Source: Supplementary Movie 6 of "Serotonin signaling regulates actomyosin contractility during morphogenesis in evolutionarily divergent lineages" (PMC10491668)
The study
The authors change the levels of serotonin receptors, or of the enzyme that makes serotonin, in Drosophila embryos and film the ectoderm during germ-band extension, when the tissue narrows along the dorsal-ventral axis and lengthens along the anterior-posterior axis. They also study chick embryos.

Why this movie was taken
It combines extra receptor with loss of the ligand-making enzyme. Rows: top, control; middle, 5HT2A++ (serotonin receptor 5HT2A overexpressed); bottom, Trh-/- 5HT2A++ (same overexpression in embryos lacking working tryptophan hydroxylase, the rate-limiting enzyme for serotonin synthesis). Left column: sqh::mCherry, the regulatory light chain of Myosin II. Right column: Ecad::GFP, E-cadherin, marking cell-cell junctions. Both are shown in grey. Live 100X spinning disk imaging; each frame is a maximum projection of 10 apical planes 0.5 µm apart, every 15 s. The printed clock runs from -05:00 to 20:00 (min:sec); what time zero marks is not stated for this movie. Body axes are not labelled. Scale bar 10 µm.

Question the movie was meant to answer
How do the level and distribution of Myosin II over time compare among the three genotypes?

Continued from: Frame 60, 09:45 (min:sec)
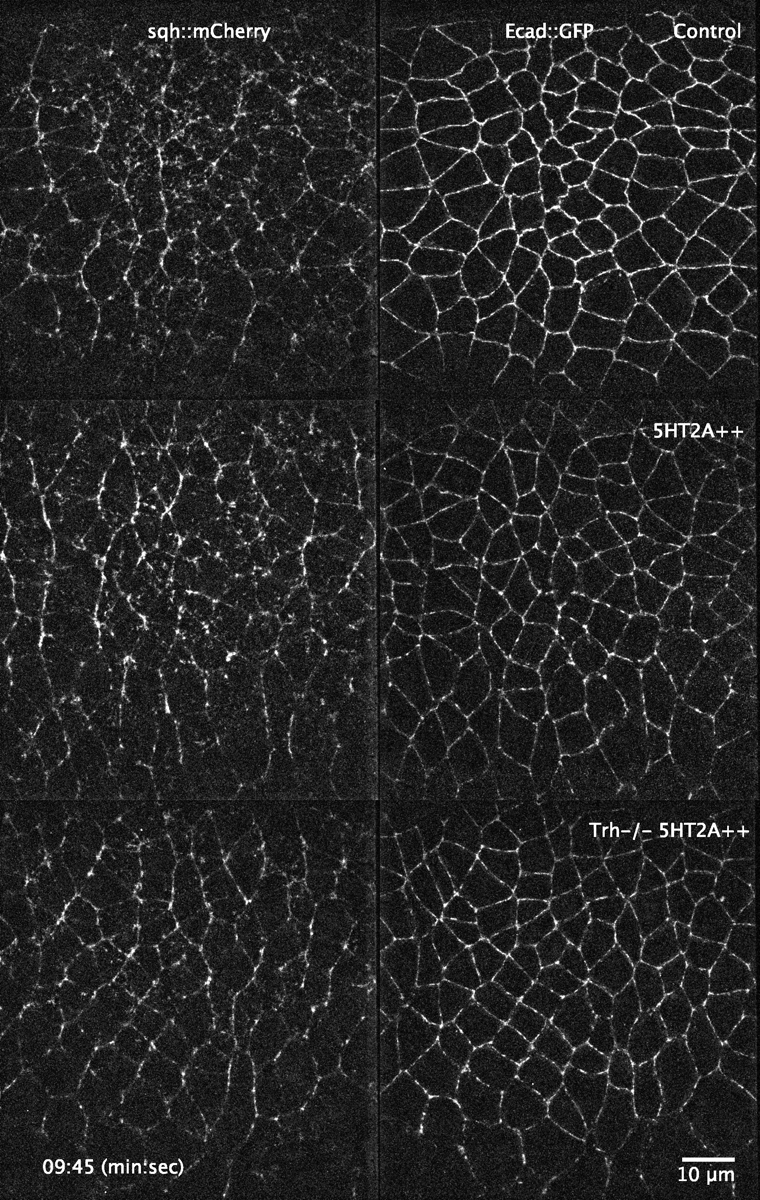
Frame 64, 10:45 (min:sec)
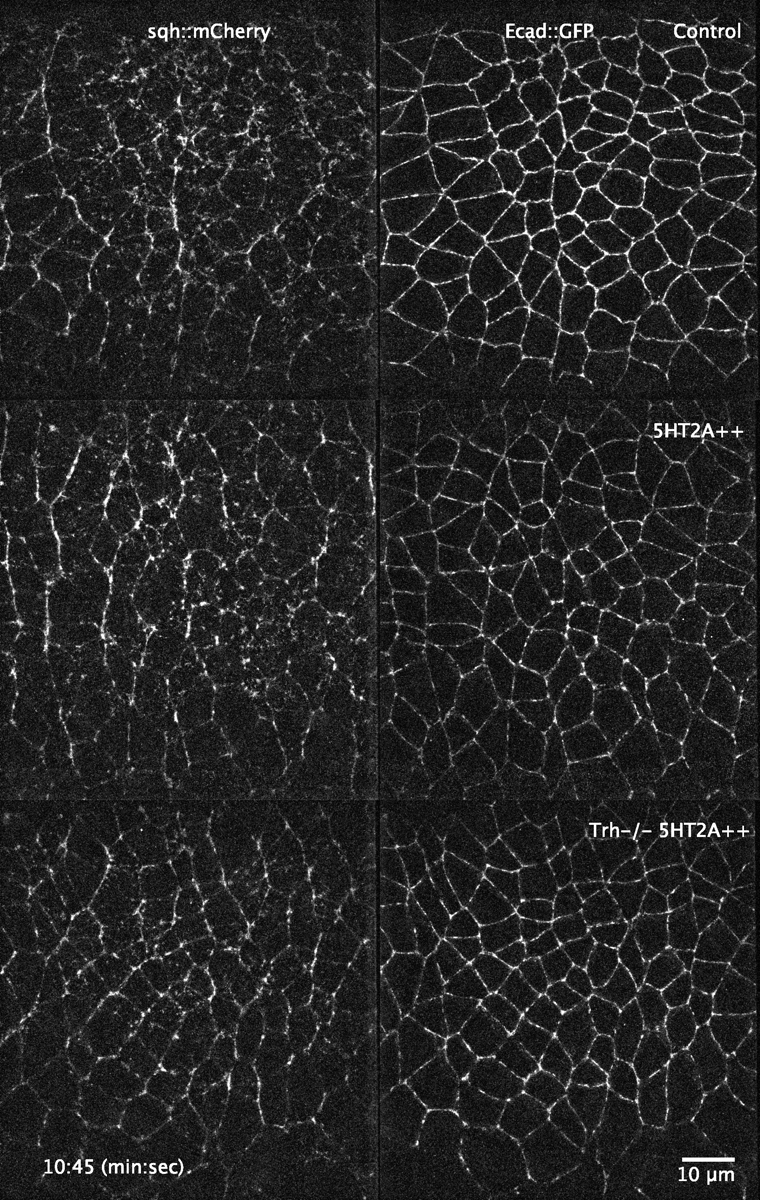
Junctional and medial contractility separate again in 5HT2A++. Bright apical foci flare over the central cells during the first 15 to 30 seconds, then disperse into finer speckles, mostly over cells further along the tissue. The thick central junctional segments thin with them, so their inward spread was partly a pulse. By contrast, the long cables toward one side become smoother and more continuous, and another strengthens at the opposite edge. These polarised cables therefore outlast individual pulses, probably through sustained local Rho1 activity or stabilisation under load. A further neighbour exchange completes near 10:30.

In the control, Myosin II regathers into an apical meshwork over one cell group and a cable several cells long beside it, so its junctional polarity recovers almost to its early value and its favoured junctions nearly match those of 5HT2A++. Some kinked E-cadherin junctions around the small cells straighten, perhaps as apices relax or junctions take up slack.

Trh-/- 5HT2A++ loses its longest cable to a short segment and gains weak apical speckles and cross-junction outlines, while another exchange occurs near 10:15. Its medial pool is active but lacks coarse flares.

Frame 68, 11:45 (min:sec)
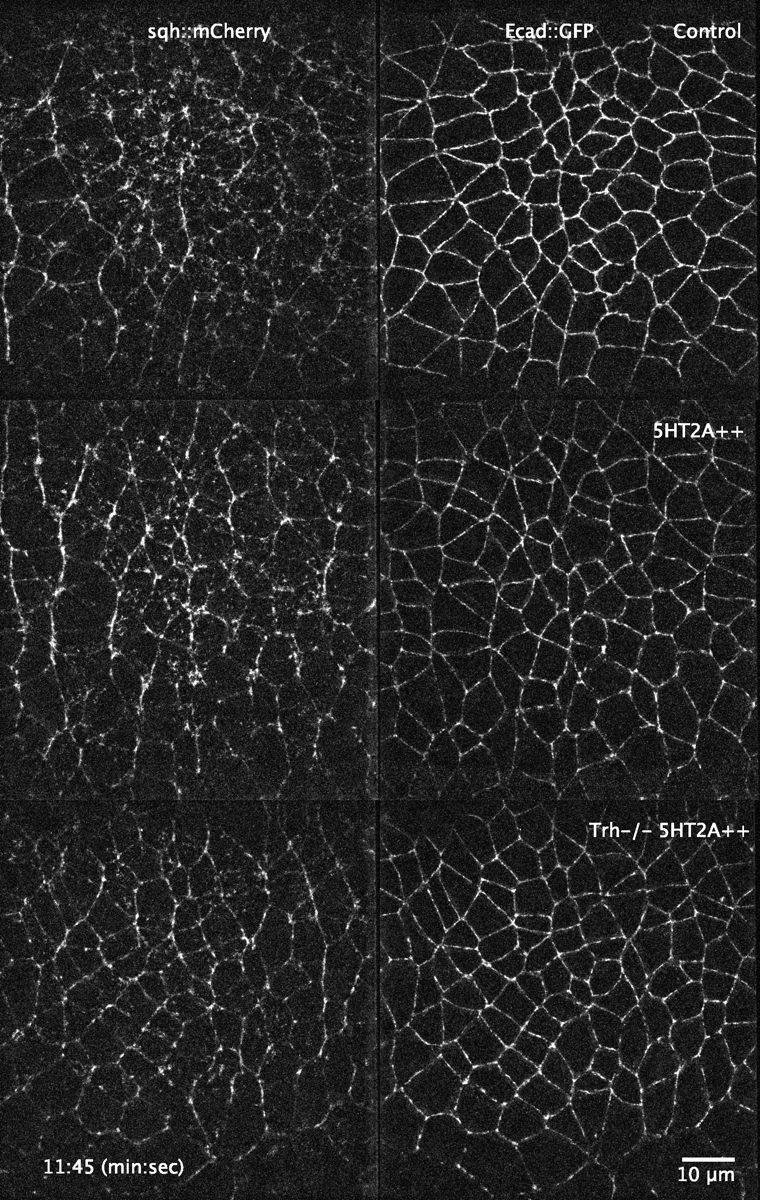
Medial pulses in 5HT2A++ are again passing between cells while the polarised cables hold. A compact Myosin II focus builds beside a central junction over about 30 seconds, then breaks up within 15, and smaller clusters appear over cells further along. One of these lies next to a bright E-cadherin spot, perhaps where a short junction is being compacted. The long cables toward one side persist, and an outer one strengthens, supporting a longer-lived junctional pool alongside brief pulses.

In the control, the cable several cells long thins and breaks up while a fine apical meshwork covers the small-celled group, and neighbour exchange now completes: near 11:00 two pairs of cells lose their contact and the cells on either side of the lost junction meet. E-cadherin junctions in the small-celled group become strongly kinked again. Kinking thus recurs where medial Myosin II is dense, which strengthens the idea that pulses shrink apices faster than junctions shorten.

Trh-/- 5HT2A++ loses much of its weak apical speckling and relinks a thin cable several cells long near one edge, with faint outlines elsewhere. It fluctuates too, but at lower amplitude.

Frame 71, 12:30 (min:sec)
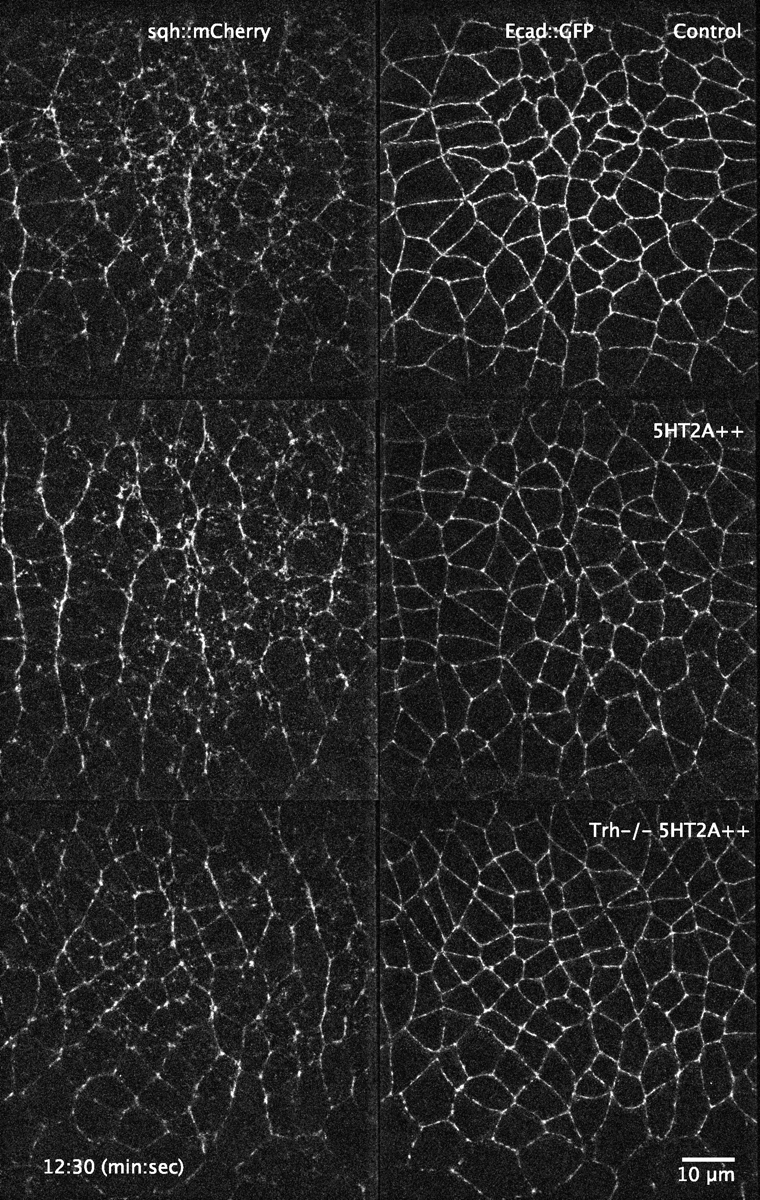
Serotonin-receptor overexpression keeps feeding two pools of different lifetime in 5HT2A++. The long Myosin II cables toward one side stay continuous throughout, joining at a fork where cell junctions meet, while the medial foci turn over. The compact clusters beside the central junctions disperse, that junction chain brightens for about 30 seconds, and fine foci then spread over cells nearer the opposite side, partly encircling one apex. A separate clump builds beside a favoured junction over the last 30 seconds. The bright E-cadherin spot noted earlier is gone, so it gives no firm evidence of a compacting junction.

In the control, the cable through the small-celled group reforms while its medial meshwork persists, and some kinked E-cadherin junctions smooth, perhaps as shortening takes up slack. Its lengthening has meanwhile slowed to about 1% per minute although junctional Myosin II is high, so motor level alone does not set the speed of extension.

Trh-/- 5HT2A++ holds its thin edge cable and strengthens several polarised segments, with Myosin II also outlining oblique junctions. Cable persistence therefore does not seem to need Trh; what remains missing is the thickness of the cables and the strong medial foci.

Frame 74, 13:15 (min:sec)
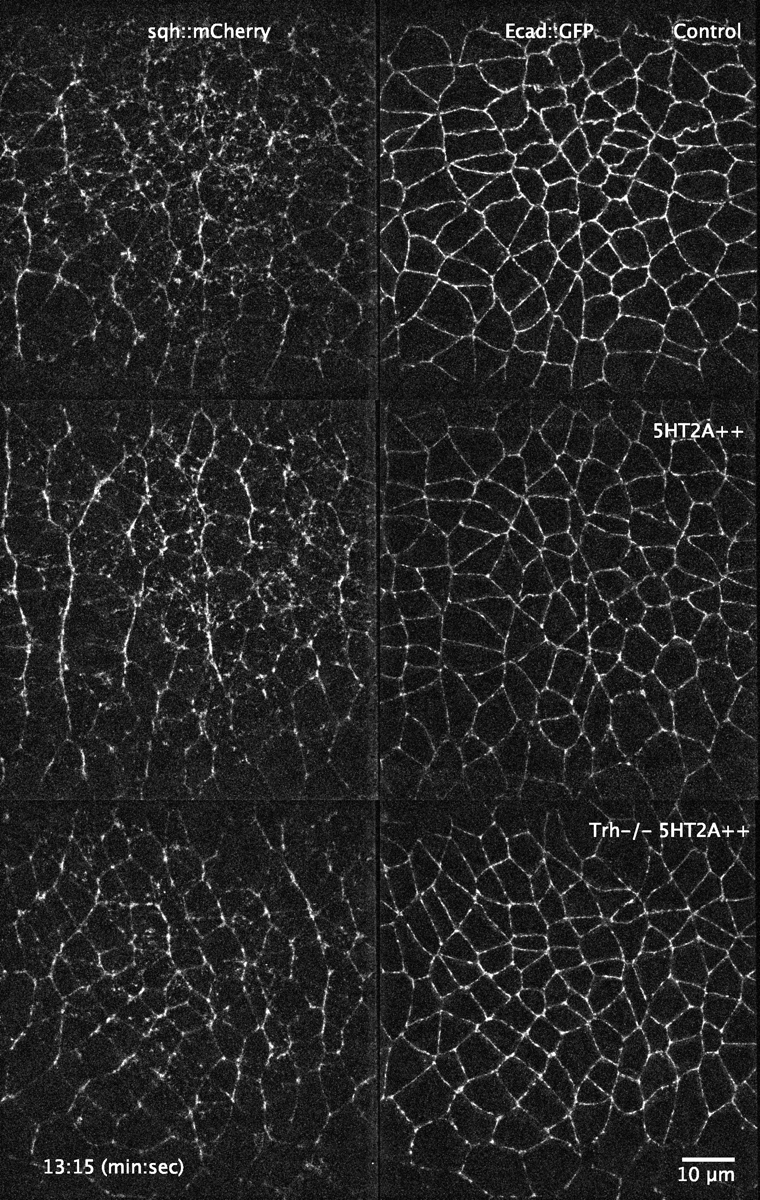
Myosin II in 5HT2A++ is shifting back toward its junctional pool. The coarse clusters and the clump beside a favoured junction break up into finer apical speckles, while short central segments join into smoother cables several cells long, roughly parallel to the persistent cables toward one side. Earlier central segments faded along with the foci, but these strengthen as the foci disperse. Medial flow could be supplying them, or junctional Rho1 activity could be holding motor there independently; I cannot trace a transfer.

The control does the reverse. Its medial meshwork gathers over the small-celled group, with a brief compact focus near 13:00, while the cable through that group shortens and becomes beaded. Some E-cadherin junctions there stay kinked, and groups of four cells close onto shared vertices.

In Trh-/- 5HT2A++, the thin edge cable persists but becomes more uneven, and weak Myosin II outlines more whole cells, with fine apical speckles. Both pools remain active at low amplitude, still consistent with the receptor's excess effect needing serotonin.

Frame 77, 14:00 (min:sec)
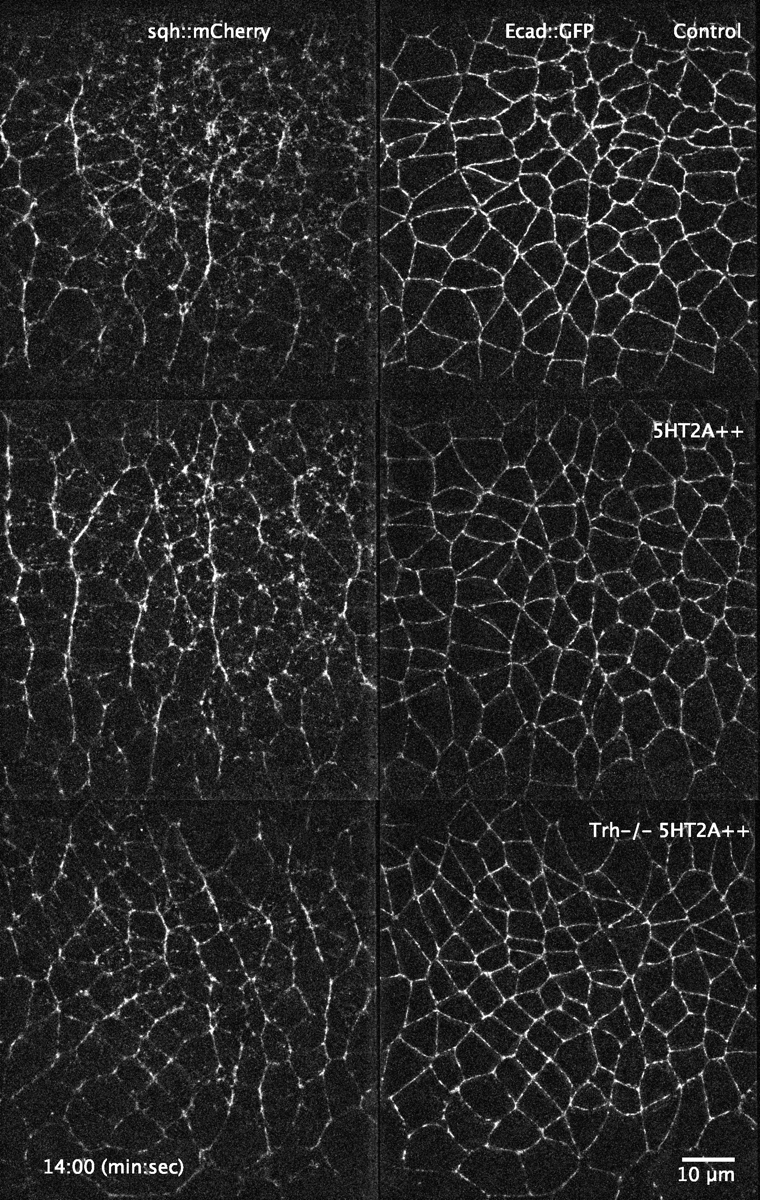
Polarised junctional contractility is strengthening in the control. The beaded Myosin II cable through the small-celled group joins within about 30 seconds into a smoother, straighter line several cells long, while the dense medial meshwork beside it persists. A junctional rise therefore need not follow loss of the medial pool; tension along aligned junctions may help stabilise the motor there. Kinked E-cadherin junctions remain near the meshwork.

In 5HT2A++, the forked and neighbouring long cables hold throughout. Medial foci brighten over cells on the opposite side near 13:45, then break into finer speckles as a cable at that edge becomes more continuous. The extra contractility is now mainly many parallel cables plus scattered foci. The control's best cable locally matches them, and averaged over all favoured junctions the excess over the control has shrunk to about a tenth.

Trh-/- 5HT2A++ keeps its thin edge cable and links a second polarised line beside it as apical speckles thin. Polarity survives loss of Trh, but its favoured junctions reach only about three quarters of the 5HT2A++ level and its apices stay almost free of bright foci.

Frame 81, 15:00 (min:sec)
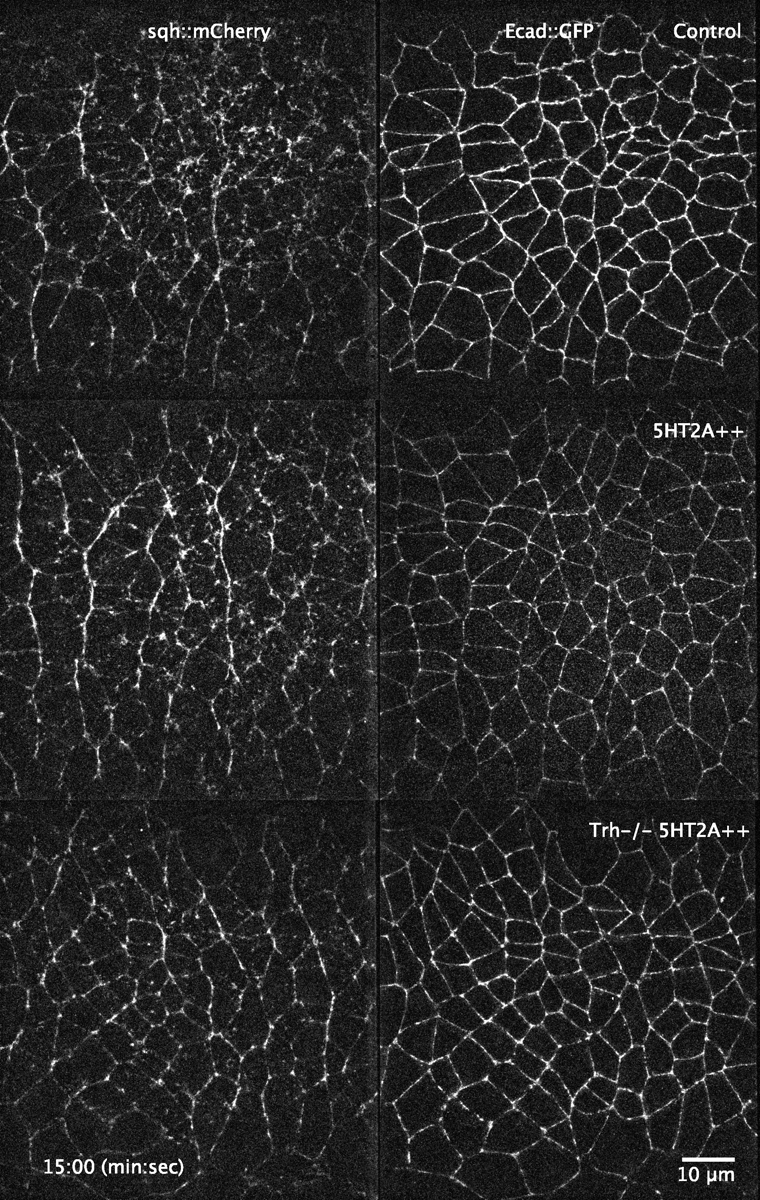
The polarised cables in 5HT2A++ keep remodelling locally: those toward one side of the tissue and through its centre persist, while the one that had strengthened at the opposite edge breaks into faint segments as the flowing sheet carries it toward the limit of the imaged area. The central chain is coarse and bead-like at first, then becomes smoother as foci beside it thin. The forked cable also holds, but one of its arms weakens while bright knots form on the other, so junctional persistence is set locally, probably by uneven Rho1 activity or load.

In the control, the straight cable through the small-celled group thins within the minute while the medial meshwork stays dense beside it. Its stabilisation was therefore brief. E-cadherin junctions there remain kinked, and another four-cell group closes onto a shared vertex.

Trh-/- 5HT2A++ keeps its thin edge cable, but the newly linked line fragments and weak Myosin II outlines many cells. Near 14:45 two of its cells part and their neighbours meet, so intercalation continues. Polarity persists at low amplitude, still without strong medial foci, consistent with the excess needing serotonin.

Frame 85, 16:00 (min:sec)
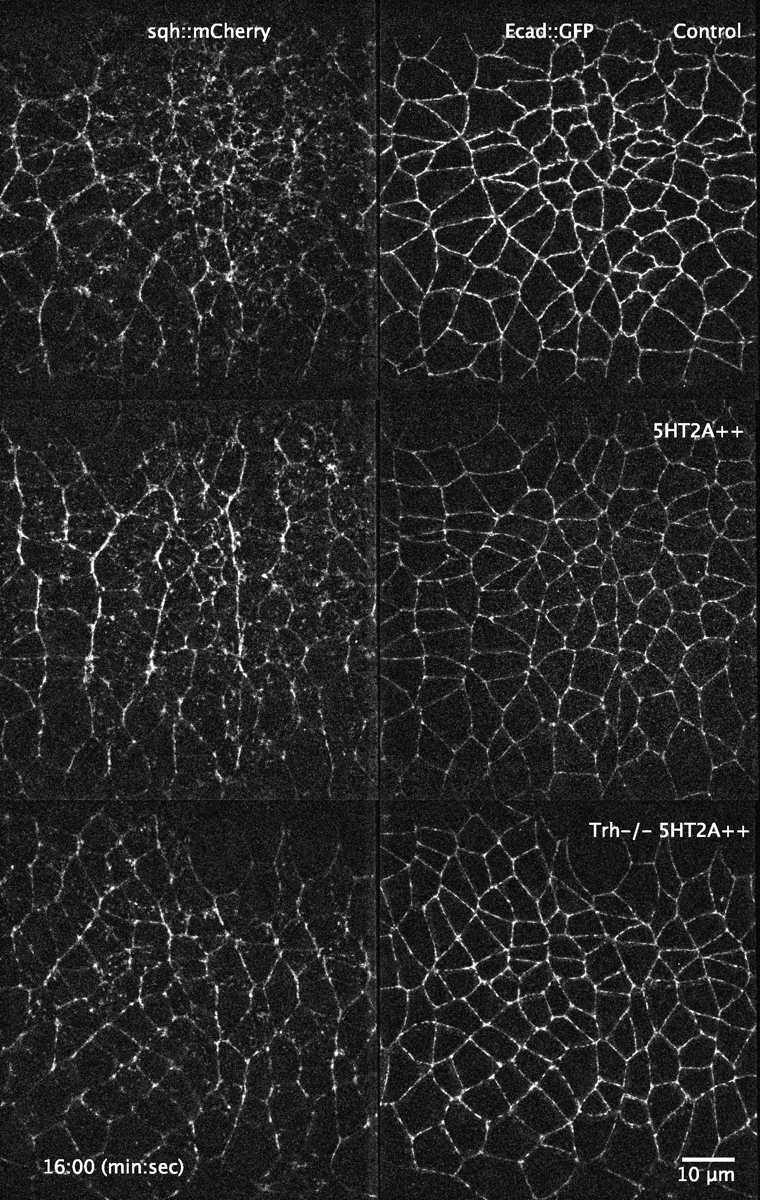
The persistent junctional pool in 5HT2A++ is widening its reach. The forked and central cables hold throughout, and the central one becomes thicker and straighter as a short, bright cross-segment beside it disperses after about 15:30. A further polarised line, between the centre and the opposite side, fills in and brightens within 30 to 45 seconds, so cables are still being built on that side. A new medial cluster flares there from 15:45, so pulsing continues beside stable cables.

In the control, the straight cable breaks into knots and short segments while the medial meshwork spreads more finely over neighbouring cells. A neighbour exchange completes there near 15:15, among cells with kinked junctions, so slack outlines do not prevent intercalation. Kinked E-cadherin junctions now also appear around cells further along, again consistent with apices shrinking faster than junctions.

Trh-/- 5HT2A++ loses its brightest central segment, and its edge cable becomes beaded. Weak outlines and speckles remain, so the excess still appears to require serotonin.

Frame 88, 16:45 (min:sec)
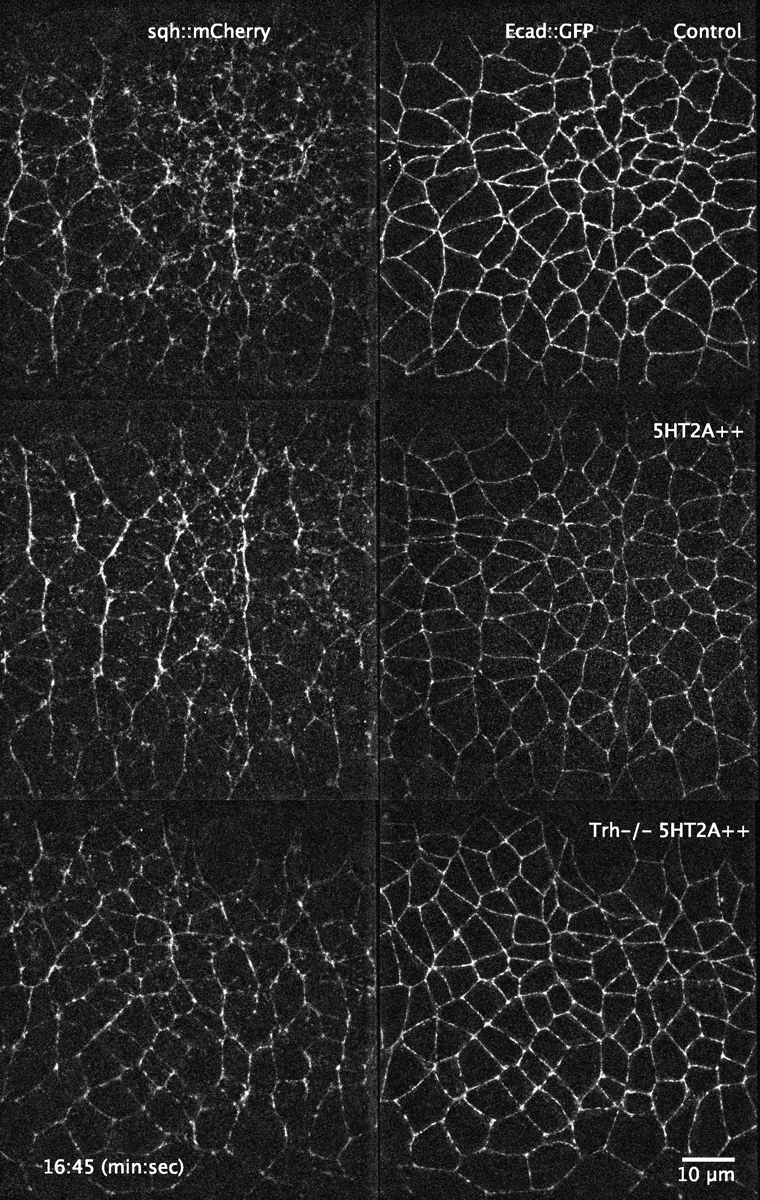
The 5HT2A++ ectoderm is keeping its polarised cables while its medial pulses relocate. The apical cluster on the opposite side disperses within about 30 seconds, and fine foci gather over the central cells beside the thick cable, with others over cells lower on the opposite side. The forked and central cables hold, and two toward the near edge become smoother and more continuous. The line that had just filled in on the opposite side thins again, so the junctional pool's reach there fluctuates. Sustained Rho1 activity or load probably keeps the other cables stable.

In the control, the knots rejoin into a straight cable through the small-celled group by 16:30, while the medial meshwork peaks and then thins. Several kinked E-cadherin junctions further along smooth out, supporting reversible slack rather than lasting shortening.

Trh-/- 5HT2A++ dims to thin outlines and short polarised segments, with a weak edge cable and no strong medial foci. The receptor's excess still appears to need serotonin.

